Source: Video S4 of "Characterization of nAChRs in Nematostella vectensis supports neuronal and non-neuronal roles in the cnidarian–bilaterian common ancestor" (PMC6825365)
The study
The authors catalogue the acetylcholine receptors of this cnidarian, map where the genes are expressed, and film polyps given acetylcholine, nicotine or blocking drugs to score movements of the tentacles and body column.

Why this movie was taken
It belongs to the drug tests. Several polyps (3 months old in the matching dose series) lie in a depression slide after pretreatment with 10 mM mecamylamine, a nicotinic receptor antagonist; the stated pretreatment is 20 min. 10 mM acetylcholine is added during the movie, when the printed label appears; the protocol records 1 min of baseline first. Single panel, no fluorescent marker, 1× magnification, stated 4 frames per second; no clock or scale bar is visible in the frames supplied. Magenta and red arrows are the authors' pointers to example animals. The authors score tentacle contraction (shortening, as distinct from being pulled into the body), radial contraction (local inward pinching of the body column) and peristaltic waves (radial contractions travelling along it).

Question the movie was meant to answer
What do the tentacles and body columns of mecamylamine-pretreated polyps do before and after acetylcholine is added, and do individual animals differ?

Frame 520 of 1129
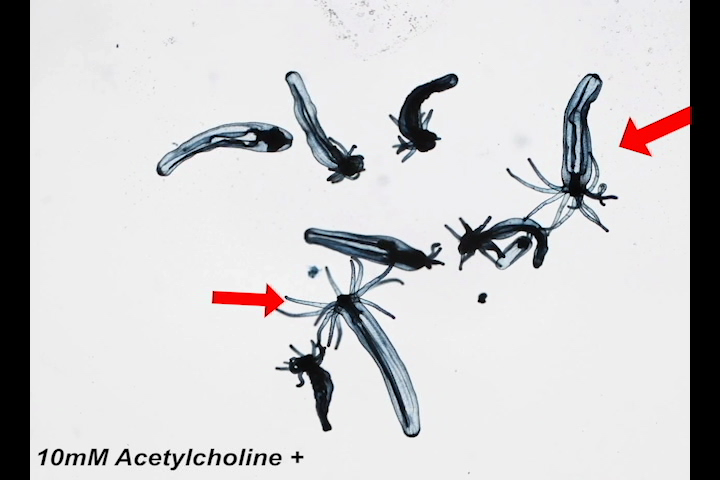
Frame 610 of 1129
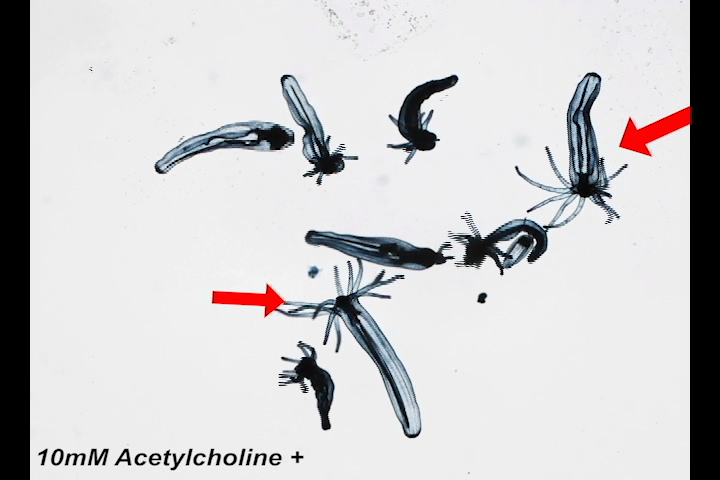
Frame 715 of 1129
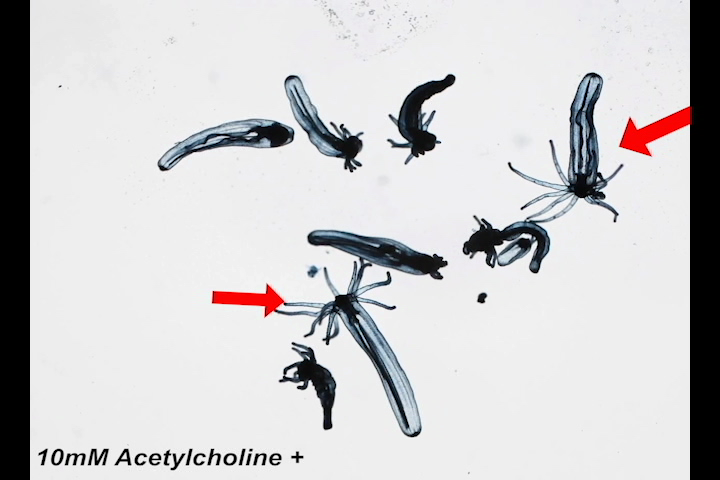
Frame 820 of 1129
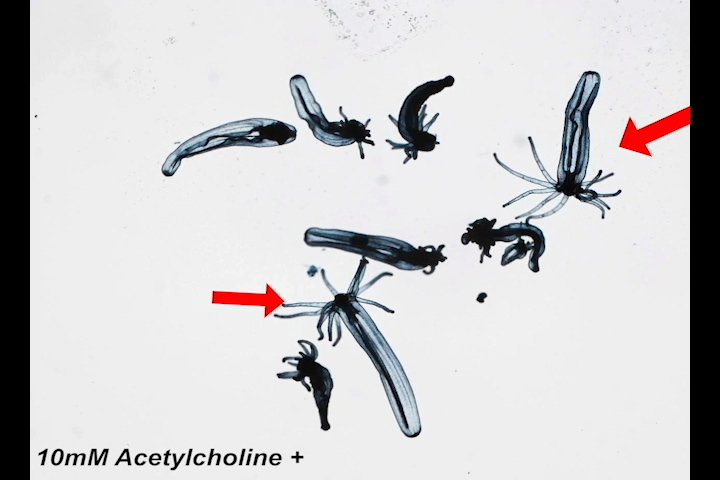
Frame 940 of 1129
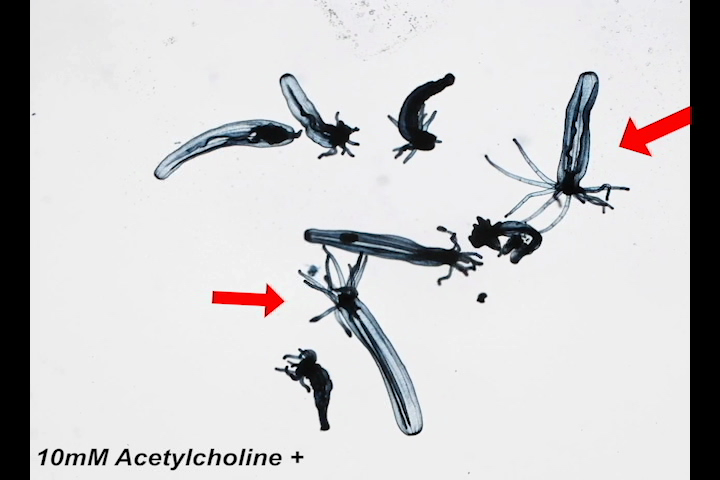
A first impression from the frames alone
Late, strong crown contraction despite mecamylamine, with very different recovery in the two neighbours. Seen: both crowns keep projecting tentacles for many images after the pipette. Between about 610 and 715 they become stubby and dark. The horizontal crown then re-extends stepwise, while the curved one stays a compact star to the end. Known: mecamylamine is a nicotinic antagonist, and the longitudinal muscle remains able to contract. Inference: the delay does not fit the prompt response in the companion movie. Candidates are fading or unequal block, slow penetration, a spared receptor pathway, or contact-evoked or spontaneous contraction. The differing recovery suggests contact alone does not set the duration.

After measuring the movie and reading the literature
One drug-treated anemone contracts late and stays contracted
In a dish of about eight sea anemones given a nicotinic blocker and then acetylcholine, one pulled in its tentacles long after the usual acetylcholine response would be over and did not relax, while its already half-retracted neighbour dipped slightly and later opened wider than before; no available movie can show whether acetylcholine caused either event.

The cause of this event cannot be tested with the movies available: there is no mecamylamine-alone recording, and the medium, acetylcholine and nicotine movies stop before the matching time. What follows is what is seen, in one dish.

Of seven crowns measured, one, the curved polyp, collapses late and stays collapsed. Its summed tentacle length holds at about 155-165 px until frame 500, is about 53 px by 600-660 and remains low. The changepoint is frame 541, so it starts earlier than the first reader wrote, about 50 source images after the label, and is compact by 70-75. The column shortens later. The horizontal neighbour differs. It showed only short tips before acetylcholine, dipped modestly at about 700-805, and then unfolded longer tentacles than at the start. Its trace is noisy. The two events are not synchronous, so the claim of strong contraction in both holds for one of two.

The contrast with acetylcholine alone is real. In Video S3 tentacle length falls 29% within about four images and largely recovers within 10-18. Here the dish dips only about 10% after the label. That dip, a brief early dip in the curved polyp, and modest late declines in some other crowns count against a perfectly blocked, otherwise quiet dish.

An ordinary cause is most likely, about 60%, by inference. A medium-only polyp also contracts its crown and recovers slowly, though promptly after addition rather than late. The paper reports about 15% contraction in controls and oral retraction from high mecamylamine itself, which fits the horizontal polyp's starting posture. The long lidocaine-nicotine movie is quiet, but under a paralysing drug.

A difference the first reader left out is the right-hand arrowed polyp. Its tentacles lie over the curved polyp from frame 391 to the end, beginning shortly before the decline, whereas the horizontal polyp becomes free. This might explain the unequal recovery. Against it, the link is broken at a stricter threshold, earlier contacts had no lasting effect, and before frame 500 length was equal with and without contact.

The authors plot 0% contraction at 10 mM mecamylamine (Fig. 3D) and do not mention this animal. If 17 baseline images equal 1 min, it collapsed at about 4 min, inside their 5 min watch; how they scored it is unknown. One animal does not challenge their block of the prompt response. Its value is as a caution to film matched antagonist-only controls.

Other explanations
1. Fading, unequal or incomplete block with a late acetylcholine response (about 17%). For: C also dips and recovers soon after the label; one animal differs from others. Against: acetylcholine is degraded with time, arrowed neighbours stay long, and C does not relax as S3 animals do. Not excluded.
2. Contact by the right arrowed polyp (about 20%, inside the ordinary group). For: at mask thresholds 205 and 215 its tentacles are on or overlapping C from frame 391 to the end, beginning 34 images after label and about 16 before C's decline; H, free of C from about 615 to 931, opens. Against: at threshold 190 the link breaks up after 671; earlier contacts (31-145, about 175-257) had no lasting effect; before frame 500 C's length is equal with and without contact (149-158 vs 148-156 px). Projection cannot prove touch or stinging.
3. H-C tentacle contact as trigger (about 5%, inside the ordinary group). They were joined for most of the time before about 380 without collapse, and are joined again at 931-1005 while H extends.
4. Mecamylamine-resistant or slowly reached acetylcholine target (about 10%). For: nicotine gives a slow body contraction at about 4 min in the paper, near C's delay on the inferred clock. Against: that is radial and nicotine-specific in the paper, and only one animal shows it here.
5. Artefact (under 5%). Against: enlarged de-interlaced crops show C's collapse.
The remainder is unknown causes.

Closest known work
Nearest paper opened: PMC6825365 (source). Same: high-dose mecamylamine oral retraction, about 15% contraction in medium controls, relaxation after acetylcholine. Left as new: one late, lasting crown and column contraction and one late opening, both unmentioned. Not opened, abstract only: PMC4088927 (Nematostella muscle groups), PMC3882753 (spontaneous contractions in Hydra), PMC7250568 (Nematostella stinging triggers); none tests mecamylamine. Six searches gave no other Nematostella mecamylamine behaviour paper.

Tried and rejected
95th-percentile tentacle reach: leaks into neighbours and body edges. Reading 4 frames per second as real time: would make the 1 min baseline about 4 s. The idea that C shortens whenever the right polyp touches it: not supported before frame 500. A collective late response: only a slow drift in total length, while the same measure detects the large acetylcholine and nicotine responses in S3 and S5.

